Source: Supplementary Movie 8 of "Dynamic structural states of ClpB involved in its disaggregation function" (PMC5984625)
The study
The authors use high-speed atomic force microscopy (HS-AFM) to film single oligomers of purified Thermus thermophilus ClpB, an ATP-driven AAA+ protein that usually works as a ring of six subunits, at different nucleotide concentrations and in mutants.

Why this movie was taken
It is one of two movies following oligomers at 2 mM ATP. The protein is ΔN-TClpB, lacking the N-terminal domain and treated as wild type in the paper; without that domain the central pore of rings can be resolved. Samples were preincubated with 2 mM ATP at 55 °C for 1 min, then adsorbed on bare mica; imaging in the paper is at 25 °C. There is no fluorescent marker: colour shows height, brighter being taller. The AAA2 side mainly faces the mica. After a title card there is a single view, 0.1 s per frame, played in real time, with a clock in seconds. No scale bar or height scale is visible in the frames supplied.

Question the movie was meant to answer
What, if anything, happens to ClpB oligomers and their neighbours over time in the presence of ATP?

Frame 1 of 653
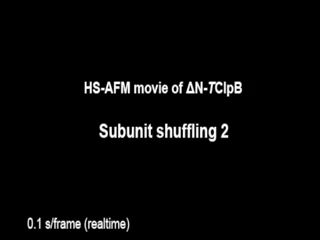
ClpB is a bacterial disaggregase that pulls polypeptides out of protein aggregates, in cells together with the DnaK chaperone system. Each subunit carries two ATPase modules, AAA1 and AAA2, separated by a coiled-coil middle domain; six subunits usually close into a two-tiered ring. Structural work on ClpB and its relatives shows that pore loops grip the substrate and that ATP binding and hydrolysis, passed around the ring, move it through the central channel. Nucleotides sit at or near subunit interfaces, so the same cycle that drives threading can also tighten or loosen contacts between neighbours. In bulk experiments on ClpB and related disaggregases, hexamers exchange subunits, but those averages cannot show how a single ring opens or where its pieces go.

This experiment follows individual ΔN-TClpB oligomers on mica at 2 mM ATP, probably with AAA1 facing the tip, since AAA2 mainly faces the mica. At 25 °C this thermophilic enzyme is probably cycling well below its full rate, which may help 0.1 s frames catch intermediates.

No protein is visible yet: this is the title card. Its words "Subunit shuffling" give the authors' interpretation, so whether rings open, split or trade subunits remains to be seen.

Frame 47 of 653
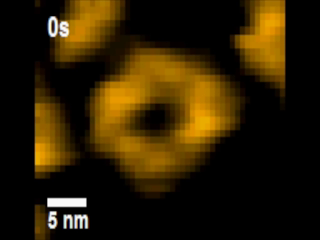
At the start of the clock, ClpB is present as a closed oligomer: one complete ring of protein surrounds a resolved central pore, the channel through which substrate would be threaded. By the 5 nm scale bar, the ring is roughly 20 nm across including tip broadening, about the size expected for a hexamer, although the six subunits cannot be counted individually. No gap breaks the ring, so the contacts between its subunits are holding at this moment, probably helped by bound ATP.

The subunits do not stand equally high. Two taller regions face each other across the pore, with lower protein between them. A simple tilt on the mica should raise just one side, so the ring is more likely twisted, perhaps as two half-spirals with subunits in different nucleotide states; one frame cannot exclude scanning noise.

Parts of other oligomers lie within a few nanometres, close enough to exchange subunits if the ring opens, but no exchange is visible yet.

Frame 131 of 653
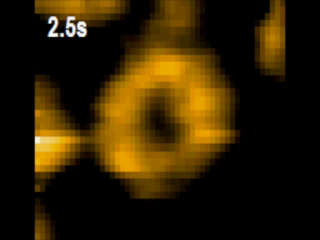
The ClpB ring stays closed over these 2.5 s while its subunits keep changing height, so its interfaces flex without letting go. The pore switches between nearly round, as at 0.2 and 1.5 s, and elongated, as at 0.8 and 1.6 s, but never closes. Beneath this flicker the twist persists: averaged over the interval, two sectors across the pore stay tall and the stretches between them stay low, most often lowest on the side facing bare mica. That supports two half-spirals, or at least one lasting seam, although tip shape could add to a fixed pattern. Other analysis of HS-AFM images of this protein puts most oligomers in a spiral class with a seam between two subunits (PMC8376356). The quicker height changes fit subunits changing state as they bind and hydrolyse ATP, but they are too irregular to call a rotary cycle.

The neighbours are more mobile. One withdraws from the ring between 1.1 and 1.6 s, while low protein from another reaches the ring's edge from 0.6 s on, with varying strength. This could be a transient contact, but tip broadening can also bridge so narrow a gap. No subunit visibly enters or leaves the ring.

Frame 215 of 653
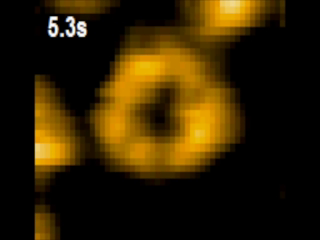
The ClpB ring keeps its circuit closed for another 2.8 s, but it distorts once and recovers within a frame. At 3.7 s a tall group of subunits swells over one side, the pore shrinks to a slit and the opposite side stretches outward; by 3.8 s an open pore and even wall are back. At 3.9 s the pore is wide and the wall facing the approaching neighbour sinks between two taller segments, to roughly half the height signal of the rest; by 4.4 s it has risen again. It never reaches the mica, so this is probably an interface straining, or subunits dropping, as nucleotide states change, rather than a break.

In most frames, however, the lowest wall is still the stretch facing bare mica, so the seam suspected earlier remains the ring's main weak point, with the stretch dipping at 3.9 s a second one.

Neighbouring protein now comes closer. A tall mass nears the ring by 4.4 s, and at 5.3 s a tall mass sits further round, joined to the rim by low protein. It may be the same oligomer sliding or a different one, because both extend out of view. Such contact would put subunits within reach of exchange, but none is seen to transfer.

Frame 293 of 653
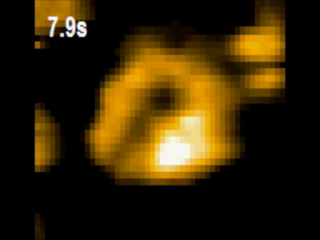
The ClpB ring's weak stretch moves round the rim in this interval, and the ring then distorts strongly at the end. The wall facing bare mica, low until now, has risen, while the wall on the side where the bridged neighbour lay becomes the lowest from 6.0 s and falls below half the height of the rest at 6.1 s. At 6.2 and 6.6 s the wall facing the persistent neighbour also dips. Both have evened out by 7.5 s around a nearly round pore. A seam that shifts is expected if different interfaces loosen as nucleotide states change, though the dips stay above the mica and do not show a break.

At 7.9 s one side stands higher than any part of the rim so far, the pore is smaller and displaced away from it, and a groove runs from the pore along the flank of the tall mass to the outer edge. Probably several subunits have risen or tilted together, straining an interface toward an open, spiral-like form; protein landing on top is an alternative.

Thin tall streaks at 5.8 s and at several times from 6.0 to 6.9 s span few scan lines and may be tip noise. The bridged neighbour withdraws by 6.2 s, and protein approaches again by 7.9 s, with no visible transfer.

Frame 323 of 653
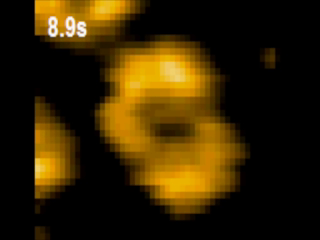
The ClpB ring recovers from its strong distortion only in part, then deforms into what look like two displaced halves. The tall side drops by 8.0 s but rises again by 8.3 s, and a raised arc persists in that part of the rim while the wall evens out around a rounder pore by 8.6 s. The groove was therefore a reversible strain. The pore stays shallower than in the first 8 s, so protein has probably shifted inward or the tilted subunits overhang it.

The next change is abrupt: by 8.7 s the outer wall has a deep notch beside a tall segment. At 8.9 s the oligomer is clearly elongated, with tall arcs at opposite ends, a flattened pore and low wall on both flanks. Probably two interfaces have loosened together, letting two groups of subunits slide apart, as nucleotide turnover could allow. This resembles the half-spiral class described for this protein, read as a dimer of trimers with two seams (PMC8376356). Movement during a scan could sharpen the notch, but the elongation persists into 8.9 s. Both low flanks stay above the mica, so the halves have not visibly separated.

One neighbour touches the rim at 8.6 s and has withdrawn by 8.9 s, while another comes close to the opposite shoulder; no subunit transfer is evident.

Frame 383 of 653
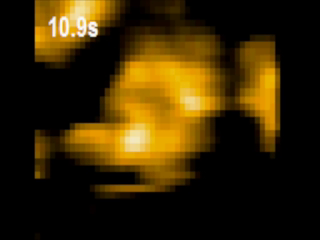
The ClpB ring tears and repairs itself, holds closed for about half a second, then opens into a clear C. It is compact at 9.0 s, but at 9.1 s it breaks into uneven tall pieces around a low centre, and at 9.2 to 9.3 s one flank remains low enough to leave a C-like ring. By 10.1 s an even wall again surrounds an open pore. Loosened interfaces can therefore re-form within about a second, so loosening does not commit the oligomer to falling apart. A low shelf lies outside one part of the rim from about 9 s, perhaps the lower tier exposed as the ring tilts.

At 10.8 s the wall toward the opposite flank's neighbour drops between two tall, rounded ends, to roughly half the rim's height, while the rest of the ring keeps its shape. Probably one interface has let go, although the gap stays above mica. Only 0.1 s later the pore is almost filled, a very tall peak stands on the far side from the gap, and an arm of protein extends outward there, toward the persistent neighbour, now mostly out of view. Opening and arm come in consecutive frames, so the ring's own subunits may be swinging out; protein docking from that neighbour is the alternative. Broken streaks suggest motion during the scan. The oligomer on the opposite flank moves closer, with no transfer established.

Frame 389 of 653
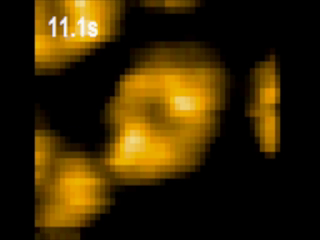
The ClpB oligomer recloses as a distinctly smaller ring while a separate mass lies beside it, so the opened ring has probably shed part of itself. At 11.0 s the oligomer is compact and very tall, its pore hidden, with the mass broadly joined to its base; the sharp streak across the ring points to movement during the scan. By 11.1 s the pore is open again and two tall segments face each other across it, but the rim's crest now lies only about 4.2 nm from the centre, against about 5.5 nm before the opening, and the pore is less than half its former area. A circuit about a quarter shorter is what losing one or two of six subunits would give. Crowding or tilting of all six is possible, but a tilt alone would have to hold every part of the rim inward.

The mass, joined to the ring by only a low saddle that tip broadening could produce, is perhaps one or two subunits wide, matching the loss. It continues toward protein at the edge of view, so a piece of a neighbour is not excluded. The oligomer on the opposite flank bridges to the ring at 11.0 s and has withdrawn by 11.1 s, leaving no visible piece behind.

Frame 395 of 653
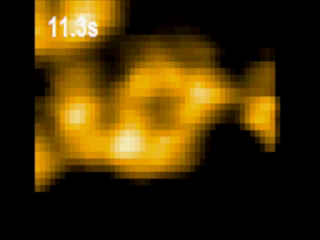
The smaller ClpB ring stretches open and recloses within 0.2 s, and ends with the outside mass against its wall. At 11.2 s two tall groups of subunits stand at opposite ends with low protein where the pore was, again resembling displaced halves, while low, streaky protein reaches from the ring to the mass, which was probably moving during the scan. By 11.3 s the pore is open inside a continuous wall, and a curved arm runs from the ring's tallest segment to a second peak alongside.

The arm is nearly as tall as the rim, so this contact is harder to blame on tip broadening than the earlier saddles. The mass seems to have swung round the ring and docked, although a different molecule could have arrived. If it is the piece the ring shed, it stays within reach and is already testing a return. It remains outside, however: the wall between is closed and the ring keeps its reduced size, so nothing has yet been taken back into the circuit. The oligomer on the opposite flank is joined only by a low bridge.

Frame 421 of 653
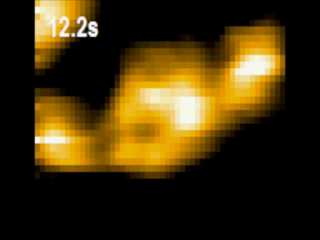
The ClpB ring lets go of its docked partner almost at once, then strains on the other side as a different neighbour comes against it. By 11.4 s the tall arm is gone. The wall it had joined is lower than the rest, so the ring looks C-like toward the outside mass, crossed by a thin strip. By 11.6 s just a low bridge remains, and through 11.9 s the ring keeps an open pore between two tall segments. The docking was therefore a brief contact. The ring also stays at its reduced size throughout, about 4.2 nm from centre to rim crest, so the smaller form is a stable closed ring rather than a passing crumple, and no subunit has been regained.

The neighbour on the opposite flank shifts along the rim, is mostly out of view at 12.0 s, and by 12.2 s lies against the shoulder, broadly joined to it. The ring's wall rises steeply on that side, and the smaller pore sits away from it, as at 7.9 s. Contact may be distorting the ring, or nucleotide-driven tilting may expose an interface that the neighbour binds. Neighbours look taller too, so part of the rise may be a scan effect. Transfer from this neighbour remains unproven.

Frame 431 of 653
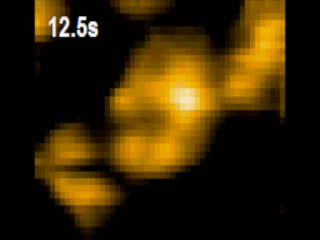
The ClpB ring is loosening the side of its wall that faces the outside mass, probably by straining an interface between subunits. That stretch is already lower at 12.3 and 12.4 s. By 12.5 s a groove runs from the elongated pore to the outer edge, between a small peak on one arm and two peaks on the other, so the ring resembles a C. The groove stays above the mica, so strain or a drop in subunit height remains as plausible as a true break.

The neighbour on the opposite shoulder stays broadly joined through 12.4 s and keeps only a low saddle at 12.5 s. The ring's tall peak there persists, weakly favouring tilting within the ring over distortion by contact.

The outside mass bridges the ring through 12.4 s, then appears as two pieces at 12.5 s. It may have split, or one mobile piece may have jumped mid-scan and been recorded twice. The loosened wall now faces possible exchange partners, but no subunit visibly transfers.

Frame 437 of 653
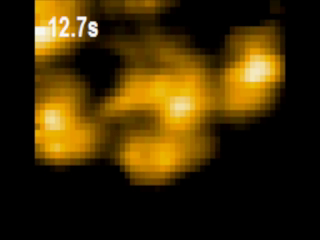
The ClpB ring stays open for another 0.2 s and its gap deepens, so an interface facing the outside mass has probably let go rather than merely strained. At 12.6 s the upper arm of the C reaches outward and joins that mass through protein of middling height, while the other arm ends in a tall tip. By 12.7 s the upper arm tapers toward the mass with only a low link, and the opposite arm is lower and more set apart. The mouth of the gap falls to less than half the height signal of the rim, as deep relative to the wall as any dip so far, and no closed circuit surrounds the pore from 12.5 to 12.7 s. It does not reach mica, though a tip this broad could not resolve the floor of a narrow gap.

The outside mass is a single body at 12.6 s, so its two pieces at 12.5 s were probably one molecule recorded twice as it moved, although a piece could have left. It is larger and taller by 12.7 s, but it extends out of view and both ring arms remain, so this could be more of a neighbour arriving rather than subunits gained. The opposite neighbour keeps only a low saddle. Open ends of a ring that seems to lack subunits now face a possible partner, yet transfer is not shown.

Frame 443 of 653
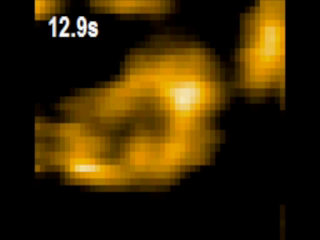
The opened ClpB ring now appears to take the outside mass into its own circuit, the clearest candidate so far for subunits joining through a gap. At 12.8 s the upper arm runs unbroken to the mass, while the pore is nearly hidden between very tall segments; a flat streak there suggests movement during the scan. By 12.9 s the lower arm also reaches the mass through fairly tall protein, and one elongated loop encloses a larger lumen. The mass thus sits between the two free ends, as expected if exposed interfaces capture new partners.

Only low protein links the upper arm to the mass at 12.9 s, so that joint may be loose or just tip broadening. Mostly low protein now lies between the mass and the edge of view, suggesting it is largely free of whatever lies beyond, whether it is a shed fragment or donated subunits. The opposite neighbour, still bridged at 12.8 s, withdraws by 12.9 s. Earlier docking lasted about 0.1 s, so lasting incorporation is unproven.

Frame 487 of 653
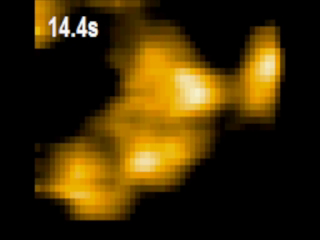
The ClpB ring does not keep the outside mass in its circuit: it drops back to a compact closed ring, then strains apart again. The large loop still holds at 13.0 s, with the mass very tall between the free ends. At 13.1 s only low, abruptly cut protein remains where the mass stood, so the mass was probably moving during the scan, and by 13.2 s the ring is again a C open on that side. By 13.3 to 13.4 s a continuous wall surrounds the pore, with a separate mass nearby. The association therefore lasted about 0.2 s, and the ring returns to its reduced size, so this looks like a failed attempt to fill the gap, although a swap could have passed unseen.

The closed form lasts through 14.3 s, its pore narrowing and lengthening while the outside mass shifts along the rim and bridges to it to varying degrees. At 14.4 s two tall groups lie on either side of a low band with no clear pore, again resembling displaced groups of subunits, probably with two interfaces loosened. The band stays above the mica, so full separation is not shown. The outside mass abuts one group and the opposite neighbour bridges to the other, placing both near potentially exposed interfaces.

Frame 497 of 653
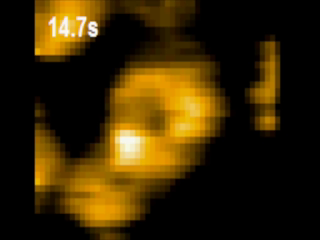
The ClpB ring rejoins its two displaced groups of subunits, so the strained state was again reversible. Two tall groups separated by a lower band persist from 14.4 to 14.6 s, too long for a single scanning glitch. By 14.7 s a pore is visible again, with two peaks on one wall and a very tall peak at the rim nearest the outside mass. The closure is uneven: between that peak and the opposite arc the wall stays low, though well above mica. One interface there is probably still strained, or its subunits sit low in their nucleotide cycle.

The opposite neighbour's bridge fades by 14.6 s and is gone by 14.7 s, showing no lasting capture. The outside mass stretches away from the ring at 14.6 s, then lies slightly further off, joined by low protein. Other protein appears beside it at the edge of view, either a newcomer or a piece of the mass. The tall rim peak could be added protein, but the ring is no wider than it has been since 11.1 s and the mass is still outside, so tilted ring subunits are the likelier explanation.

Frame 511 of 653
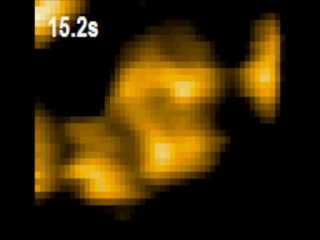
The ClpB ring slides back into two displaced groups of subunits, and does so quickly. At 14.8 s a pore still lies between two tall groups, but by 14.9 s it has gone and a waist separates the groups; a low band stays between them through 15.2 s. Probably the interfaces on both flanks have loosened again as nucleotide states change. At 15.2 s one flank is joined by protein of middling height and the other is indented; neither reaches mica, so the groups remain connected. The tallest point moves to the far group at 14.9 s and is shared between the two at 15.0 s, as expected if subunits in both tilt up and down rather than one piece of protein sitting on the rim.

The group nearest the outside mass joins it through fairly tall protein at 15.1 s, making a chain of three tall groups, as if the mass had caught a loosened end. By 15.2 s the link is low, so the contact again lasted about 0.1 s. The opposite neighbour meanwhile returns, with only a low saddle to the other group. Neither contact demonstrates exchange.

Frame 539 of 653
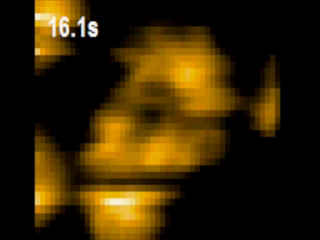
The ClpB ring rebuilds itself, holds closed for about half a second, then opens toward the outside mass and spreads. From 15.3 through 15.9 s a continuous wall surrounds a small resolved pore, so the loosened interfaces have re-formed, still in the reduced ring. Tall peaks persist on the two sides facing the neighbours while their relative heights change, as expected if subunits there tilt with nucleotide state. The outside mass is bridged to it most strongly at 15.6 and 15.8 s.

At 16.0 s the wall on that side gives way: it is lowest there, below half the rim's height, and streaked protein sweeps from the ring to the mass, so both were probably moving during the scan. By 16.1 s the oligomer is markedly broader, with a deep lumen between a tall arc and a second arc carrying two peaks. The flanks joining the arcs are low but above mica. The second arc reaches toward the place of the mass, so it may include protein gained from it, as expected if a gap admits the piece shed earlier. A large mass still lies beyond a cleft, but the cleft runs straight along the scan lines, so one body that jumped during the scan could have been recorded twice. The opposite neighbour, linked through 15.9 s, has mostly withdrawn. Whether the wider form persists is the test.

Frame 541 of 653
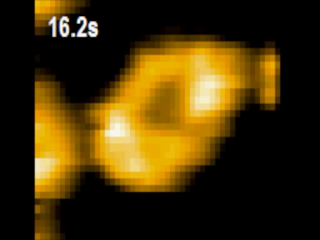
The ClpB ring recloses within 0.1 s as the outside mass disappears from beside it, and it recloses large: this is the strongest sign of subunit capture so far. A tall, continuous wall now surrounds a single elongated pore, so the low flanks seen at 16.1 s have filled in and the loosened interfaces have probably re-formed. The rim's crest lies about 5.6 nm from the centre, as before the opening at 10.8 s and well beyond the 4.1 nm of 15.9 s, and the pore has doubled in area. The wall is thick and extends further toward the place the mass occupied, now bare mica. The simplest reading is that one or two subunits have entered through the gap and completed the ring.

Some of the mass could instead have left the view or moved to the neighbour alongside, which now looks larger and taller and is bridged to the ring by low protein. The opposite neighbour also appears taller, so some of the ring's rise, though not its width, may be a scan effect. Subunits still cannot be counted, and one frame does not show lasting incorporation.

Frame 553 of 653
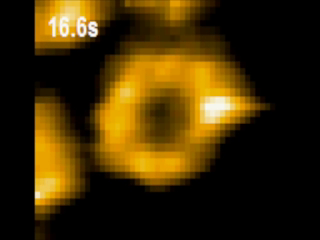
The ClpB ring relaxes into a rounder closed form and keeps its full width, so the protein gained as the outside mass vanished has probably been incorporated. The elongated wall of 16.2 s gives way by 16.3 s to a rounder one, and through 16.6 s it surrounds a wide, deep pore of about 40 nm², as large as in the first seconds and about three times that of the reduced ring. Its crest stays near 6 nm from the centre. Most of the rim drops to a more even height, as expected if subunits that had tilted settle back. Losing the long shape does not mean losing the gain. Whether the same subunits returned or others took their place cannot be told.

One segment on the opposite neighbour's side stays tall and shifts along the rim. At 16.6 s it rises sharply and points outward just as that neighbour disappears from view. This could be a subunit tilting out or protein landing from the neighbour, but the spike narrows along the scan lines, so movement may exaggerate it. The low shelf outside another part of the rim, present since about 9 s, is clear again, perhaps the exposed lower tier, and a new oligomer comes close to it by 16.6 s.

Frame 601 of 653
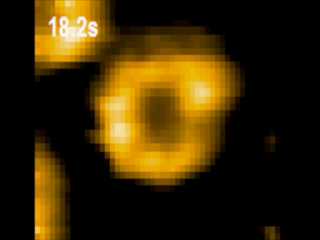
The ClpB ring keeps its restored width for another 1.6 s while one stretch of its wall repeatedly weakens and recovers. The spike of 16.6 s shrinks to a broad tall segment that remains part of the rim. The opposite neighbour is back at the edge of view by 16.8 s, which weakens the idea that the spike was protein it had left behind and favours a tilted ring subunit.

The wall beside that segment is the lowest part of the rim almost throughout. It falls to about half the height of the rest at 16.7 s, looks like the mouth of a C at 17.0 s, is low again at 17.2 s, when the whole ring is uneven, and at 17.7 to 17.9 s, yet never reaches mica. One interface there is probably strained, a seam between a high and a low subunit, as in the spiral form described for this protein (PMC8376356). By 18.2 s it has partly risen and two tall regions again face each other across the pore, without the halves separating.

Neighbours make only weak contacts. The opposite one reaches the ring by thin, brief links, the newcomer near the low shelf leaves by 17.6 s, and another neighbour, bridged on and off, has withdrawn by 17.9 s. The shelf persists without it, so it probably belongs to the ring. No further exchange is seen.

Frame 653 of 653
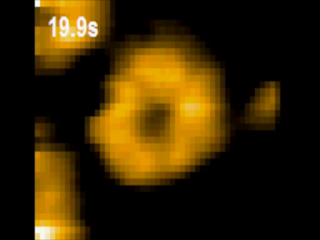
The ClpB ring ends the movie closed and in one of its calmer states, its interfaces holding after repeated loosening. The low wall of the previous seconds has filled in by 18.4 s. A last uneven spell at 18.7 s, with tall segments across the pore and a lower wall between them, settles by 19.0 s into a more even rim and a slightly tighter ring, its crest about 5.1 nm from the centre. The two-sided twist almost disappears, as if all interfaces were now similarly engaged. One moderately tall segment and the low outer shelf remain.

Neighbours still probe it. Thin streaks reach the ring from one at 18.4 s and another at 18.7 s, but each spans few scan lines, so they may be protein moving under the tip. The second stays close through 19.6 s, showing a central depression, probably the pore of another ring, then draws back by 19.9 s as more of the opposite neighbour comes into view.

Over 20 s this oligomer opened, ran for about 5 s as a smaller ring with a separate mass beside it, and regained its full footprint as that mass vanished. Loss and recovery of one or two subunits is the simplest account, but without counted or labelled subunits the movie cannot say whether they were the same ones, so true exchange remains an inference.

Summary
ClpB is an ATP-driven ring that threads polypeptides through its central pore. Because nucleotide sits at or near subunit interfaces, its ATPase cycle can also loosen the ring. On mica at 2 mM ATP, one oligomer stayed closed for its first seconds, with two tall sectors across the pore and lower wall between them. It distorted briefly at 3.7 s and strongly at 7.9 s, stretched into two displaced but connected halves at 8.9 s, tore unevenly at 9.1 s and was evenly closed again by 10.1 s. At 10.8 s it opened into a C. From 11.1 s it was closed again but smaller: the rim's crest lay about 4.2 nm from the centre instead of 5.5 to 5.8 nm, the pore shrank to about a third, and a separate mass lay beside it. The small ring reopened from 12.5 s, took the mass between its free ends at 12.9 to 13.0 s, lost it, and reclosed small by 13.3 s. Displaced groups returned at 14.4 to 14.6 and 14.9 to 15.2 s. At 16.0 s its wall gave way toward the mass, and by 16.2 s the mass had gone and the ring was full-sized. It kept that size, with a recurring weak stretch until about 18 s, to 19.9 s.

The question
The movie largely answers it. At 2 mM ATP a ClpB ring opens, probably loses one or two subunits (10.8 to 11.1 s), recloses as a smaller ring for about 5 s, and regains them or others (16.0 to 16.3 s). The size change and the presence of the outside mass share the same start and end, and the rim of oligomers in two companion movies, at other ATP concentrations or without the shuffling title, never changes by more than about 12%. In the companion shuffling movie a ring breaks into two arcs, and one joins a neighbouring fragment, so such pieces do move between oligomers. Here, subunits cannot be counted, the mass often touches protein at the edge of view, and the returning subunits need not be the ones that left. Compaction by tilting is a less likely alternative. A ring at 10 µM ATP also shows tall groups across its pore, and no ATP-free condition is available here, so the movie cannot show that ATP turnover causes the opening.

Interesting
1. The ring repeatedly deforms into two tall groups joined by low protein (8.9, 11.2, 14.4 to 14.6, 14.9 to 15.2 s). This resembles the half-spiral class, a dimer of trimers with two seams (PMC8376356), yet it also occurs while the ring seems to lack subunits, so the groups need not be trimers. I am moderately sure of the shape, less of the cause. Crosslinking chosen interfaces, or mixing in ATPase-mutant subunits, should change how often it occurs.

2. The smaller ring closes around a resolved pore and persists for 5 s. If one or two subunits are missing, four or five can form a closed circuit, which could keep the oligomer together until a replacement arrives. I am fairly sure of the shrinkage, less of the number. Covalently linked dimers or trimers of known size, or subunits carrying a bulky tag, could count them.

3. A low shelf outside one part of the rim appears at about 9 s and persists to 19.9 s, even after a nearby oligomer left. It may be the lower tier exposed by tilting, or a displaced middle domain; a change in tip shape could also add to it. Middle-domain deletions, or a bound antibody fragment, could identify it.

